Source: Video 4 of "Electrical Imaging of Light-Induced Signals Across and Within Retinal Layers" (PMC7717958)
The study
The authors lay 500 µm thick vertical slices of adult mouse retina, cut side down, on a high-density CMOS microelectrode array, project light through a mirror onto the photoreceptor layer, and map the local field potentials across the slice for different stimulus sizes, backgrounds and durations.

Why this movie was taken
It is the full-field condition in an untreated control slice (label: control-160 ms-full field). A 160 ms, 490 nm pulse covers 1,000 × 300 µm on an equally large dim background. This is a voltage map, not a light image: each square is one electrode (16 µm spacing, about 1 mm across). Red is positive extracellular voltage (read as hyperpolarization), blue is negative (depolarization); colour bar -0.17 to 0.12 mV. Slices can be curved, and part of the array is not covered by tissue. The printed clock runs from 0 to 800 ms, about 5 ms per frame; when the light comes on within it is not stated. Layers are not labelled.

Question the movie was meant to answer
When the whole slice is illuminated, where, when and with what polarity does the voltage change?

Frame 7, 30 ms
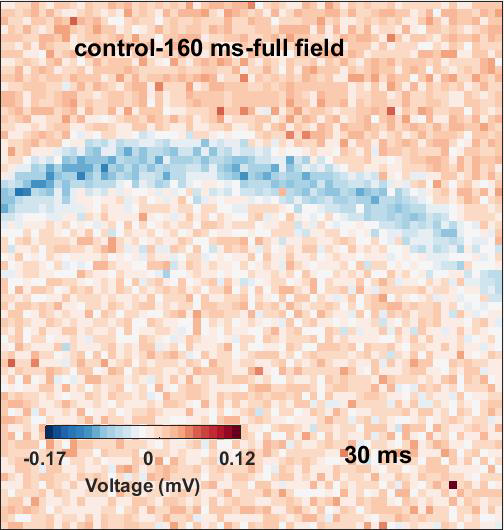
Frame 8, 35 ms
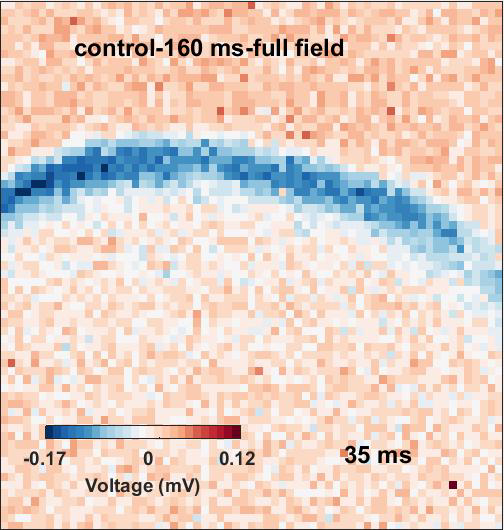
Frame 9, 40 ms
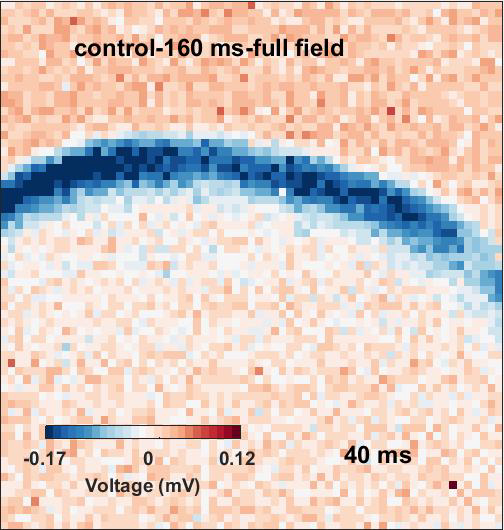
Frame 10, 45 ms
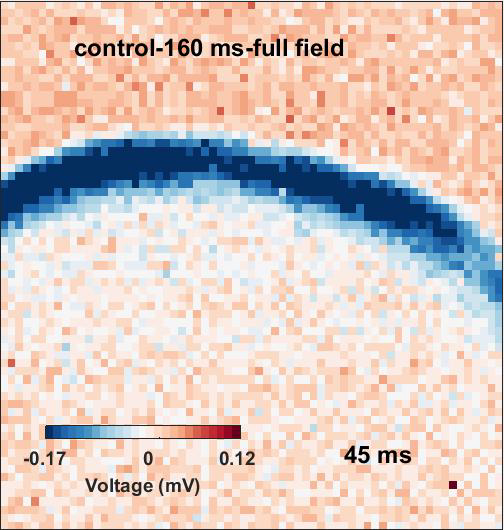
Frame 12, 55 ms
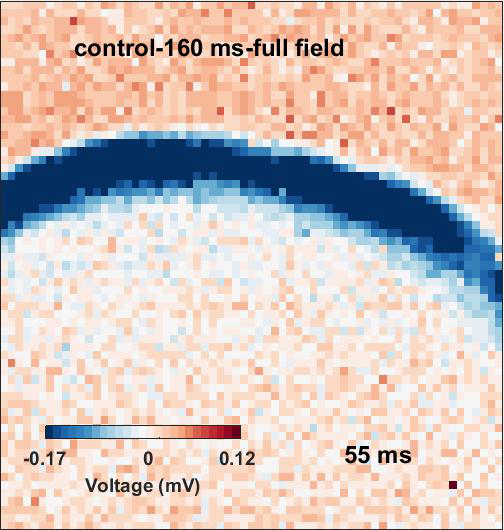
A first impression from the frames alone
The field polarity across the tissue may fit suppressed photoreceptor dark current, not only ON-bipolar depolarization. Frames: as the arc turns negative the convex flank turns weakly positive and the concave flank slightly negative, and this holds while the sink fades without reversing. Established: in a b-wave the vitreal side becomes positive relative to the outer side. Suppression of rod dark current does the opposite: it removes a standing sink at the outer segments and a standing source at inner segments and terminals, so light makes the outer side more positive and the inner-segment to terminal zone more negative. Inference: if the convex side is the photoreceptor side, the polarity, the roughly 100 µm depth and the slow monotonic decay could fit rods hyperpolarizing. The rule 'negative means depolarization' would then fail here. If the convex side is vitreal, the same pattern fits a b-wave generator. Layer orientation therefore decides the interpretation, and the notes did not make this point.

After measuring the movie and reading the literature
Inner retina negative, photoreceptor side weakly positive
In a lit retinal slice the inner layers go strongly negative while the photoreceptor side goes weakly positive; a stain that appears to be of this same slice places the negative band in the inner layers, which argues against loss of the photoreceptors' dark current as its main source, but the drug test that would settle it was not done.

The deciding drug test, L-AP4 with iGluR block, is absent from the paper and cannot be run on movies. What follows therefore argues against the dark-current reading without excluding it.

What is seen. After conversion to voltage, V4 near 155 ms has +13 µV on the far convex side, a clipped arc (below about -158 µV), -47 µV on the near concave flank and -15 µV further in. The signs last to 800 ms, but before frame 5 they are reversed (arc +29, convex -6). White in this colour map is about -20 µV, not zero. Across six movies from apparently two slices, the negative arc and negative near-concave flank appear in 6 of 6. The strip over the outer nuclear layer is clearly positive in only 4 of 6, and far-concave negativity occurs in only 3 of 6. In V6 the two far sides do not differ.

Which layer. Figure 2C overlays a nuclear stain on what appears to be this recording; three odd electrodes match by eye. The outer nuclear layer lies on the convex side in the pale/positive zone, and the blue band runs from its inner border to the ganglion cell layer. The stain covers one slice. The early trough lies 48-64 µm inside the outer edge in 6 of 6 movies, and the apparent outer current source falls in the outer nuclear strip in 6 of 6. Suppressed dark current should make that strip a sink (established physiology, applied by inference). Glutamate blockers strongly reduce the IPL and GCL signals, while OPL/INL negativity survives. The survival fits ON bipolar cells but would also fit photoreceptors.

What speaks against my reading. The current estimate is coarse, and its sink sits 1-2 electrodes deep in the knockout slice against 2-3 in the control. The outer positivity does not lead: its half-rise is later than the sink's in 5 of 6 movies, though clipping and weak strip signals blur this. So a direct photoreceptor origin for it, which the paper expects, is not shown here either; return current, which the paper also allows, fits as well. It outlasts the sink in both knockout movies, one slice, which hints at a second generator there only.

The field is also not a plain b-wave dipole, since the IPL is negative; M-wave or slow-PIII currents remain untested additions.

Figures 1, 2, 3, 5, 7 and supplementary pages 2 and 3 were viewed. The polarity and its layers are already in the paper. Flat-mount work shows that L-AP4 separates these components. The dark-current explanation of the sink is not supported; little is new.

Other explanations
(a) The arc is mainly suppressed photoreceptor dark current: about 8%. For: outer-positive, inner-negative polarity; OPL/INL negativity survives DNQX+AP5. Against: Hoechst depth (1 slice), trough inside the outer edge and apparent source in the ONL strip (6 of 6), IPL/GCL drug sensitivity, no outer positivity leading the sink where the strip is measurable.
(b) Pure b-wave dipole (OPL sink, IPL source, as listed): about 5%. For: an ON pathway response is expected. Against: IPL and GCL are negative.
(c) M-wave or slow-PIII-like Müller-cell current is a major part (IPL sinks): about 10%. For: negative IPL, lagging outer positivity. Against: no potassium or glial test exists here; the trough is nearer the INL/outer IPL.
(d) Convex edge is vitreal: about 1%. Refuted by Hoechst and by the light path.
(e) Reference shift or display explains the far flanks: likely part of them (V6 difference -1 µV; far concave sign varies), but cannot explain the near-concave negativity in 6 of 6 or the 28-35 µV far difference in V2, V4, V5.

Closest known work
PMC7717958 (opened, full text): nearest, same data. It already gives orientation, polarity and the photoreceptor/inner split. Left as new: only the explicit dark-current question and our rough check against it.
PMC10351385 (opened, passages): review of intraretinal sources and sinks (b-wave OPL sink/IPL source; M-wave IPL sink; slow PIII). Same question; no lateral slice map.
PMC4969741 (opened, passages): mouse flat-mount micro-ERG; L-AP4 abolishes the b-wave and leaves a larger a-wave, i.e. the missing test; no depth profile.
PMC10295796 (opened, passages): mouse explant micro-ERG, a- and b-wave assignment; flat preparation.
PMC5703729 (opened, abstract/introduction passages): rods partly escape saturation; bears on rods only.
Karwoski & Xu 1999 (rabbit CSD): seen only as a reference in a check, not read.

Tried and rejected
Frames 1-4 positive arc as an a-wave: its peak is at 3 electrodes, in the sink, with the convex side negative, so not an ONL signal. Carry-over from the previous pulse plus baseline subtraction is possible, but the electrode-wise correlation with the late residual is -0.53 in V4 and about 0 in V2, V3, V6; cause left open. Raw colour as polarity: rejected (white is about -20 µV). Far-concave negativity as general: rejected, 3 of 6. Independent outer timing as a general finding: dropped, KO slice only. Searches for slice CSD and proximal negative response found nothing closer.

